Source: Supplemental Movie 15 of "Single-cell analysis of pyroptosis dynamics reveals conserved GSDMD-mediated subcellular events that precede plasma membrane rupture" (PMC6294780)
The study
The authors trigger pyroptosis, a lytic form of cell death driven by inflammatory caspases, in primary mouse bone marrow-derived macrophages and follow single cells live by spinning disk confocal microscopy.

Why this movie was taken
It compares a calcium signal with dye entry in cells given anthrax lethal toxin (LeTx), which activates the NLRP1b inflammasome. Macrophages are from C57BL/6J mice carrying a functional NLRP1b allele. Green is Fluo4, a preloaded dye that is brighter when bound to calcium. Red is propidium iodide (PI) in the medium, which stains DNA once it can enter a cell. Left: transmitted light (DIC); right: merged fluorescence, maximum projection of a z-stack (5 or 8 planes, 2 µm apart). The upper row is probably a mock-treated cell and the lower row a LeTx-treated cell, as in the paper's similar movies; this movie's own legend was not available. One frame per 1.5 min; clock in h:min from the start of imaging, 00:00 to 01:13. Scale bar 10 µm.

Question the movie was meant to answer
Do the calcium signal, PI staining and cell shape change after LeTx, and if so when and where relative to each other?

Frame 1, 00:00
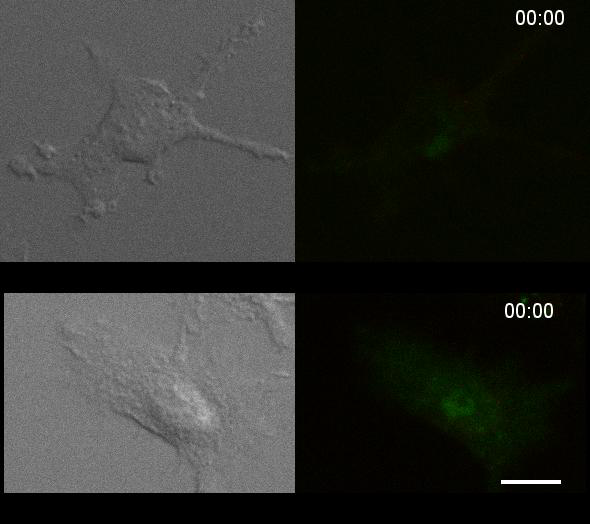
These are mouse bone marrow-derived macrophages, which keep cytosolic calcium near 100 nM against millimolar levels outside by means of pumps and an intact plasma membrane. LeTx tests that barrier from within. From other work, its protective antigen delivers the protease lethal factor into the cytosol, where it cleaves NLRP1b. Proteasomal degradation of the cleaved N-terminal part frees a C-terminal fragment that activates caspase-1, which cuts gasdermin D into a pore-forming fragment. Such pores could admit calcium, raising Fluo4, and also PI, which lights up on DNA; whether the two arrive together is the question here.

At the start, both macrophages look alive and intact. The upper, probably mock-treated cell is spread with long thin processes, and the lower, probably LeTx-treated cell is broad and flat around a thicker central body. Neither shows nuclear PI, so neither membrane is detectably permeable to the dye. Fluo4 is dim in both, consistent with resting calcium. It is somewhat brighter in the lower cell, with a small ring near the cell body, probably dye around the nucleus or in organelles. Because Fluo4 brightness also depends on loading and cell thickness, this difference does not establish higher calcium. If the lower cell received toxin, any intracellular signalling has not yet visibly breached it.

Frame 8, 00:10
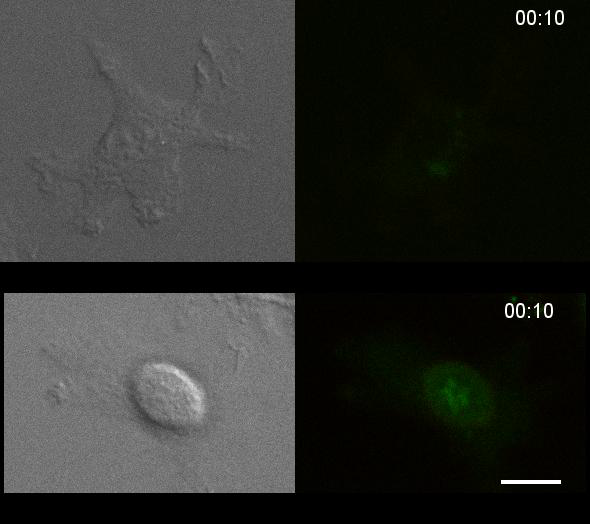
The lower, probably LeTx-treated macrophage loses its spread shape before its membrane becomes detectably permeable to PI. Its textured central body thickens over the first minutes and is a smooth-edged ovoid by 00:09, while the surrounding lamella becomes so thin that it shows mainly as a Fluo4 haze with small ruffles at its far edge. Those ruffles mean actin is still being remodelled there, so the margin has not fully retracted. Actomyosin tension drawing cytoplasm into the body as adhesions weaken could do this. So could early gasdermin D pores that let ions and water in and swell the body; the frames cannot separate these.

Fluo4 redistributes more than it rises: it dims in the periphery and, by 00:09-00:10, fills the ovoid around a brighter irregular centre, probably perinuclear organelles or dye trapped there. Fluo4 summed over the whole cell does not increase, and a thicker body also looks brighter than a thin lamella, so there is no evidence of calcium influx. Nuclear PI is still absent, so any pores are too few or too recent to show.

The upper cell keeps extending and withdrawing processes, with dim Fluo4 and no PI, as expected of a healthy, motile macrophage.

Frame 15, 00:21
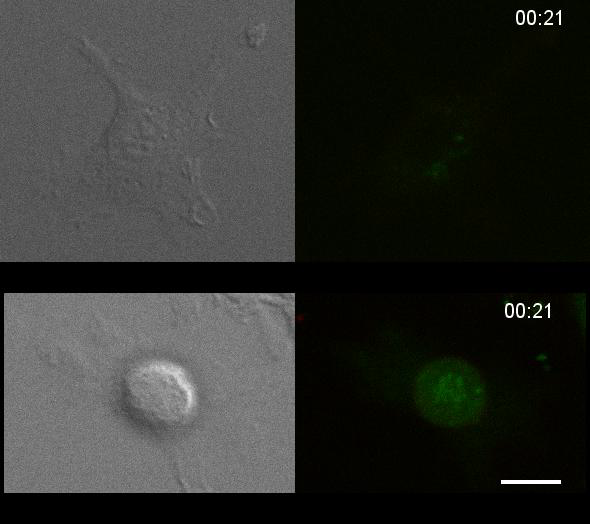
The lower, probably LeTx-treated macrophage still appears to be alive and holding its barrier: its body rounds further, from an ovoid at 00:13 to nearly circular by 00:18, while nuclear PI stays absent. Small ruffles appear and vanish at changing places well away from the body, and a dim Fluo4 haze extends around it. The thin lamella therefore persists, with actin still being remodelled at its edge, which requires ATP. That makes full retraction or lysis unlikely so far. Rounding could reflect cortical tension or modest swelling; sublytic gasdermin D pores remain possible.

Fluo4 spreads more evenly through the body and its bright centre becomes more diffuse, but there is no abrupt rise. Thickening could explain this as well as a small calcium increase.

The upper macrophage withdraws side processes and pushes out a broad ruffled margin at 00:18, with only dim, spotty Fluo4 and no PI, so imaging alone does not cause the other cell's rounding.

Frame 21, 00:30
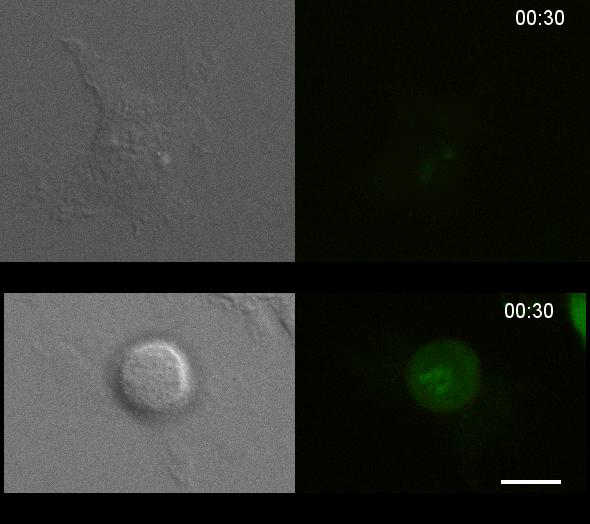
The lower, probably LeTx-treated macrophage settles into a rounded state with its barrier still holding, rather than moving on to lysis. Its body shifts slightly and becomes almost circular, but stays about 12 µm across, so it shows no measurable lateral swelling over these nine minutes. That favours cortical tension over water influx for this late rounding, although growth in height would be missed. A thin process still trails from the body, and nuclear PI remains absent.

Fluo4 in the body shows no clear sustained rise. Its mottled bright centre instead gathers into irregular streaks toward one side by 00:27-00:30, probably as organelles holding dye crowd beside the nucleus. Local calcium differences cannot be excluded.

A neighbour partly inside the field shows a wider, brighter Fluo4 edge without PI. It may have moved or rounded into view, or its calcium may have risen.

The upper macrophage keeps ruffling and reshaping its margins, with dim Fluo4 and no PI.

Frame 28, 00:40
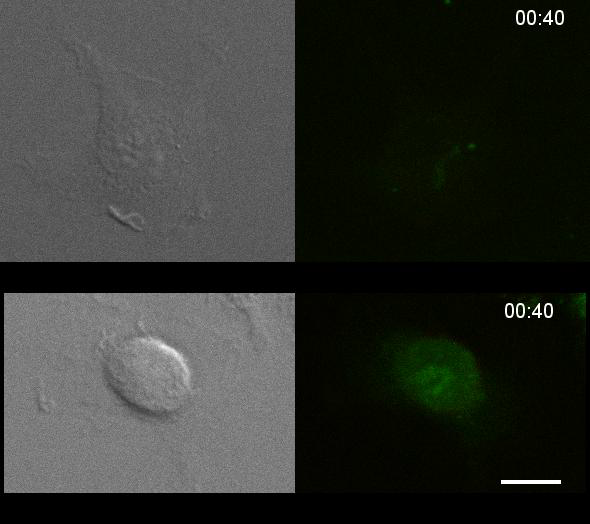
The lower, probably LeTx-treated macrophage begins to leave its rounded state. Its body stays nearly circular until about 00:37, then within 3 min becomes an oblique ovoid whose footprint is about a fifth larger, with fresh ruffles along one flank at 00:40. Renewed actin-driven protrusion and relaxing cortical tension could be letting it start to spread again. A larger footprint would also fit early swelling through a few pores; without cell height the frames do not separate flattening from a gain in volume. The ruffles do show that the cell is still motile.

Fluo4 follows the shape: its sharp outline softens, dim signal extends from both ends of the body, and the central streaks loosen. Summed over the cell, Fluo4 creeps up by about a fifth between 00:30 and 00:40, but the dim signal of the upper cell drifts up at least as much, so this is not evidence of calcium entry caused by toxin. Nuclear PI remains absent, so the membrane still excludes the dye.

The neighbour's bright Fluo4 edge shrinks, probably because that cell moves out of the field. The upper macrophage keeps ruffling, with dim Fluo4 and no PI.

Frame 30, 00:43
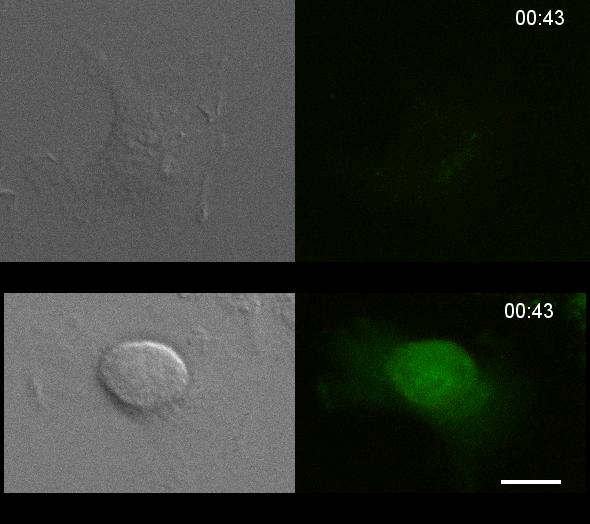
The lower, probably LeTx-treated macrophage now shows its first clear calcium rise, while its membrane still excludes PI. Fluo4 changes little until 00:42, then about doubles within one 1.5 min interval across the thick body and the thin lamella, with no matching change in body size. Thickening cannot explain that, so free calcium has probably risen cell-wide. The even glow partly masks the central streaks and suggests that calcium also reaches the nucleus.

The first gasdermin D pores could cause this: calcium enters down a roughly 10,000-fold gradient and Fluo4 responds to submicromolar levels, whereas PI must accumulate on DNA. In macrophages dying after another inflammasome trigger, larger dyes stain more slowly than smaller ones (PMC5682879). Release from the ER or an ordinary calcium transient is also possible; whether the rise lasts will help decide.

The brighter lamella confirms that the cell never fully retracted. The flank ruffles of 00:40 are gone by 00:42 and the body stays ovoid, which weakens the re-spreading interpretation, yet a ruffle stands at the far lamella edge at 00:43, so motility has not clearly ended as calcium rises. The upper macrophage keeps ruffling with dim Fluo4, so the rise is not a general imaging effect.

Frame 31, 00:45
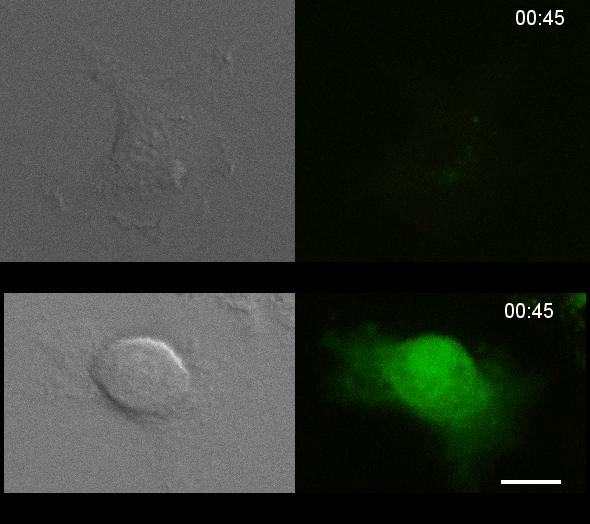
The lower, probably LeTx-treated macrophage's calcium keeps climbing, and its body now swells. Fluo4 nearly doubles again across body and lamella in this 1.5 min interval, to about 3.5 times its level at 00:42, so calcium entry or release is outpacing the pumps. A second consecutive rise argues against a very brief transient and fits growing gasdermin D permeability, although sustained store release or channel entry remains possible.

The strongest Fluo4 now fills a smooth, round area inside the body, probably the nucleus: calcium passes freely through nuclear pores, and nucleoplasm has few organelles to exclude the dye. Extra thickness there could contribute. PI is still not visible there, so calcium clearly leads detectable PI staining; the dye may enter too slowly or have bound too little DNA.

The outline of the body grows from roughly 15 by 11 µm to 16.5 by 13 µm, its texture smooths, and its edge blurs on one flank. Water entering with ions through the first pores would do this, though a loosening cortex that lets the body flatten could too. No sharp ruffle stands at the lamella edge any more. The calcium rise therefore precedes shape collapse, with swelling close behind it. The upper macrophage still ruffles with dim Fluo4.

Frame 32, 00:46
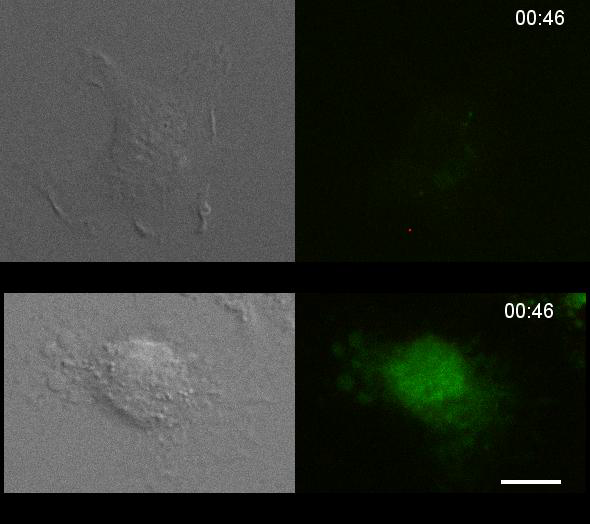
The lower, probably LeTx-treated macrophage collapses structurally within this single 1.5 min interval, about 3 min after its calcium first rose. Its smooth, raised body becomes rough and granular and loses its sharp rim, except for a smooth raised cap that is probably the nucleus, while the lamella breaks up into rounded blebs or vesicles, some containing Fluo4. Failure of the cortex and its membrane attachment is the likely cause, with calcium-activated proteases such as calpain and osmotic pressure through gasdermin D pores as possible drivers. Some vesicles could be shed in membrane repair.

Fluo4 summed over the cell falls by nearly half, in lamella and body alike. The round area that was brightest at 00:45, probably the nucleus, is now dimmer than the cytoplasm beside it. That reversal fits soluble dye escaping first from nucleoplasm and cytosol, while dye inside or around organelles stays; restored low calcium is less likely in a disintegrating cell but not excluded. Nuclear PI is still not detectable, so calcium rise and collapse both precede visible staining here.

The upper macrophage extends fresh marginal ruffles with dim Fluo4; one PI speck beside it is not nuclear, probably debris.

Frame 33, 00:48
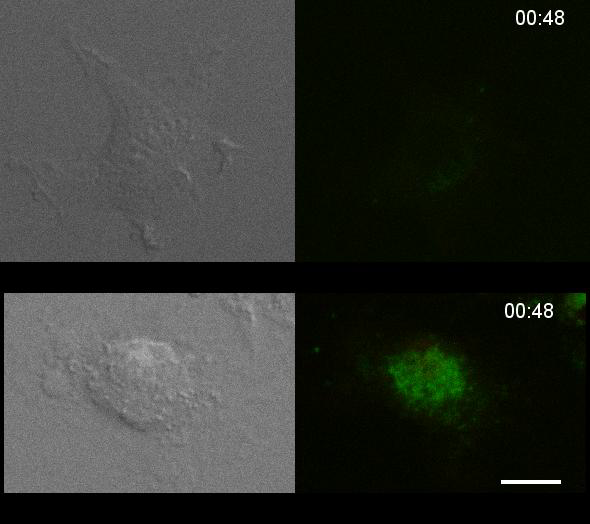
The lower, probably LeTx-treated macrophage now loses its soluble contents, and its membrane begins to admit PI. Fluo4 nearly disappears from the lamella and most of the rounded vesicles, although transmitted light still shows vesicle outlines beside the body. They have therefore probably leaked dye rather than detached. A molecule as small as Fluo4 could leave through gasdermin D pores or through membrane tears.

The remaining Fluo4 changes from an even glow to a coarse, granular mesh, probably dye held in mitochondria, ER or other organelles that still contain calcium. The round area thought to be the nucleus grows dimmer still against this mesh, as expected if nucleoplasm is losing its free dye.

A faint PI signal appears in that same round area, about twice that of the cytoplasm beside it and absent 1.5 min earlier, so PI is first detectable about 4.5 min after the calcium rise and 1.5 min after collapse. It marks a nucleus-sized region and is probably DNA; weaker signal around it may be RNA binding.

The flattened, granular body changes little further. The upper macrophage still ruffles, with dim Fluo4 and no PI.

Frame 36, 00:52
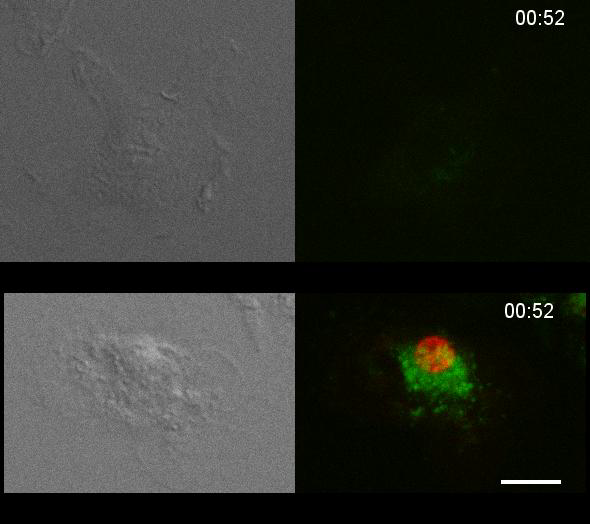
The lower, probably LeTx-treated macrophage is now clearly permeable to PI. PI outlines a compact, round nucleus about 6.5 µm across at 00:49, about 6 min after calcium first rose and 3 min after the collapse, then doubles in brightness through 00:52. Binding is still accumulating, so part of the delay behind calcium may reflect detection as well as entry. Large gasdermin D pores or membrane rupture could admit the dye; the frames cannot distinguish them.

PI places the nucleus toward one margin of the body, where the round Fluo4 maximum lay at 00:45. That maximum was therefore probably nuclear, so calcium had reached the nucleus at least 3 min before PI was first detectable there. Fluo4 now persists as sharper granules beside the nucleus and in small outlying clusters, and starts to brighten again after its fall, probably in organelles that still hold dye and meet more calcium; overlap with PI could come from different depths.

The body flattens further and its remaining rim fades. Faint curved outlines several micrometres beyond it are probably thin membrane balloons, the large extrusions that pyroptotic macrophages form after dye entry in other work (PMC5682879). The upper macrophage still ruffles, with dim Fluo4 and no PI.

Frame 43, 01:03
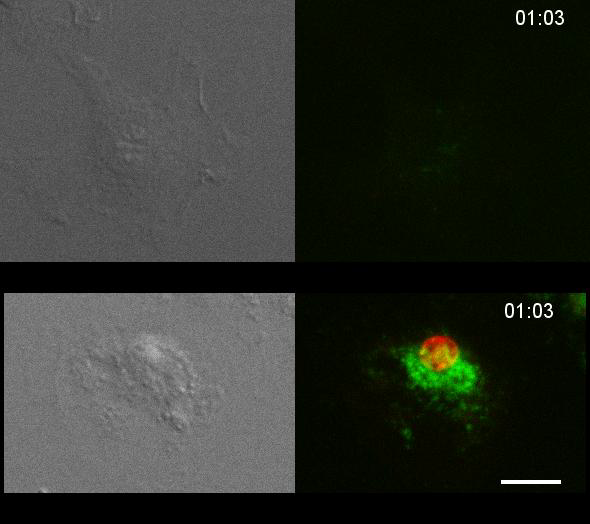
The lower, probably LeTx-treated macrophage is now a permeable corpse whose shape and PI have settled, but its remaining Fluo4 keeps rising. Nuclear PI gains only a few percent after 00:54 and is flat from about 00:57, so DNA binding has probably neared equilibrium with dye in the medium. The nucleus stays compact, round and about 6 µm across, without fragmenting as an apoptotic nucleus often would.

Fluo4 in the mesh beside the nucleus grows by about 40 percent between 00:52 and 01:03, with little change in the upper cell. The total rises, so crowding of a fixed signal does not explain it. Retained dye in organelles may be meeting calcium that seeps in from the medium, or dye may be binding to the remnant. Active uptake is unlikely, since in other pyroptotic macrophages mitochondrial activity starts to fall within a minute of permeabilization (PMC5682879). In either case it no longer reports cytosolic signalling. An outlying cluster moves about 3-4 µm further from the nucleus until about 00:57 and then nearly stops, probably passive rearrangement as the cytoskeleton relaxes.

The granular body stays attached and changes little after 00:57, with no new ballooning or regained lamella, so repair has evidently failed. The upper macrophage keeps ruffling with dim Fluo4 and no nuclear PI.

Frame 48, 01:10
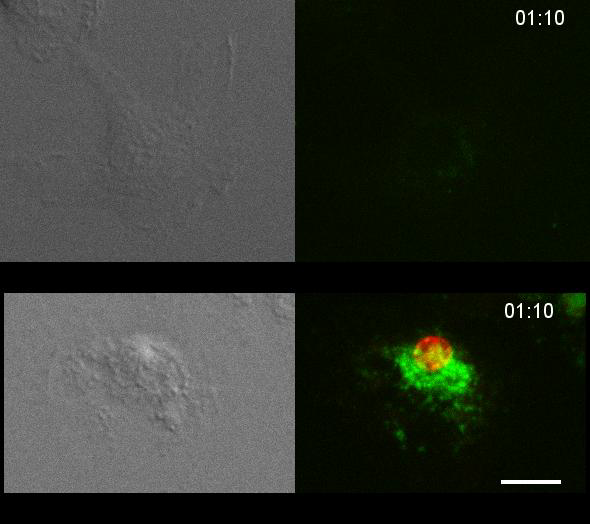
The lower, probably LeTx-treated macrophage remains an inert, permeable corpse in shape, with no sign of recovery or further breakdown. Its PI-stained nucleus stays round and compact, showing no fragmentation or dispersal of DNA. The nucleus, Fluo4 mesh and outlying clusters shift slightly together, which suggests movement of the whole remnant or field rather than active transport. Fluo4 in the mesh rises by a further sixth or so while PI stays flat, so the remnant is still changing chemically: more calcium is reaching retained dye, or more dye is binding to it. Its signal does not show that those organelles still work.

A neighbour at the edge of the field shows a somewhat larger Fluo4 patch. It is granular, unlike the smooth edge seen before 00:35, and carries a faint PI-channel signal that was absent when that edge was brighter. It therefore resembles the corpse's cytoplasm, and that cell may have lysed too, but its nucleus is outside the field.

The upper, probably mock-treated macrophage keeps forming and withdrawing ruffles, with dim Fluo4 and no nuclear PI. Its continued motility shows that an hour of imaging and dye exposure need not be lethal, though one cell per condition cannot establish that toxin caused the difference.

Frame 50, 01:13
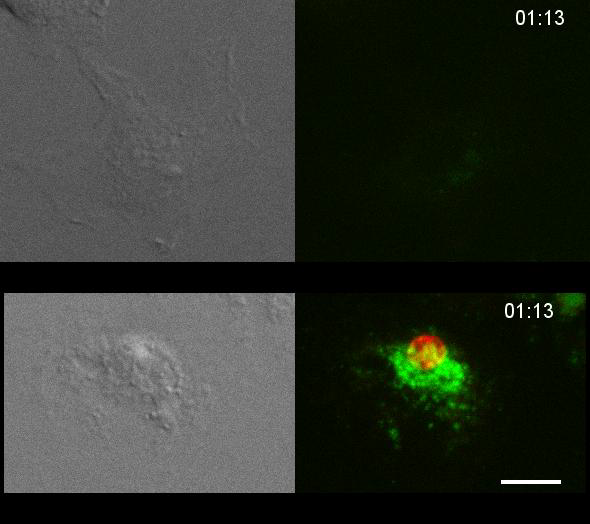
The lower, probably LeTx-treated macrophage ends the movie as a permeable corpse of stable shape. Its PI-stained nucleus stays compact and round, and Fluo4 in the adjacent mesh edges up slightly again, having about doubled since 00:49 with PI flat since about 00:57. Nucleus, mesh and outlying clusters shift together, and the neighbour's granular Fluo4 patches shift the same way. This favours drift of the whole field over movement of the remnant alone. That neighbour shows no clear further Fluo4 rise, and no stained nucleus is in view.

The upper macrophage still forms new marginal ruffles within single 1.5 min intervals, with dim Fluo4 and no nuclear PI, so its actin machinery and barrier still work.

For this one cell the order is therefore rounding by 00:18, calcium rise at 00:43, body enlargement with calcium still climbing at 00:45, structural collapse at 00:46, then nuclear PI, faint at 00:48 and clear at 00:49. Early gasdermin D pores admitting calcium before larger damage or slower PI accumulation would explain the lag, but neither the pores nor the calcium's source is shown directly.

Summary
LeTx is known from other work to activate NLRP1b and caspase-1, which frees gasdermin D to form plasma-membrane pores. Two macrophages are compared. The lower, probably LeTx-treated one rounds from a flat, spread shape by about 00:18, while a thin ruffling lamella persists and PI stays out. It remains about 12 µm across until the late 00:30s, then becomes ovoid. At 00:43 Fluo4 doubles throughout the cell, and reaches about 3.5 times its earlier level at 00:45 as the body swells or flattens, so cytosolic calcium probably outpaces the pumps. At 00:46 the body becomes granular and the lamella breaks into vesicles. Fluo4 falls, probably mainly because dye escapes as the barrier fails. PI is faint over the nucleus at 00:48, clear at 00:49, and flat from about 00:57. A compact nucleus persists to 01:13, while Fluo4 in the remaining cytoplasm about doubles. The upper, probably mock-treated macrophage keeps ruffling, with dim Fluo4 and no nuclear PI.

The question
The movie answers timing and place clearly for one cell, but only partly for LeTx, because treatment is inferred and each condition has one cell. All three readouts change. Rounding comes first, by 00:18. The calcium signal rises across body and lamella at 00:43-00:45, with body enlargement at 00:45 and structural collapse at 00:46. Nuclear PI is first detectable at 00:48 and clear at 00:49. Calcium therefore leads first PI by about 4.5 min, clear PI by about 6 min and collapse by about 3 min, each within about 1.5 min. In another recording of the study with similar dye signals (Supplemental Movie 16, legend not available to me), the Fluo4 jump also leads nuclear PI, by about 2 min. Different detection sensitivities may explain part of the lag. The frames do not show the calcium source, or whether calcium causes collapse.

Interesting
1. The macrophage rounds about 25 min before its calcium rise, without measurable lateral swelling. This may be early cortical contraction or ordinary motility. The timing is fairly certain; a link to pyroptosis is not. Image many cells with an actin reporter, with and without gasdermin D or myosin inhibition.

2. The round Fluo4 maximum at 00:45 lies where PI later marks the nucleus, and one frame later that area is dimmer than the cytoplasm beside it. Calcium probably enters the nucleus before PI does, and nucleoplasm then loses its dye early, though thickness could contribute; I am fairly sure of the place. Supplemental Movie 16 also shows the Fluo4 peak brightest over the nucleus. Test with a nuclear-targeted calcium sensor and a live DNA dye.

3. Cytoplasm beside the nucleus keeps Fluo4 for over 20 min after PI entry, and its signal about doubles while PI is flat; residual Fluo4 also climbs after PI entry in Supplemental Movie 16. Retained dye may slowly meet calcium from the medium, or dye may bind to remnants. The rise is certain, its cause a guess. Test with mitochondrial and ER markers, organelle-targeted calcium sensors, and late addition of a calcium chelator or detergent.

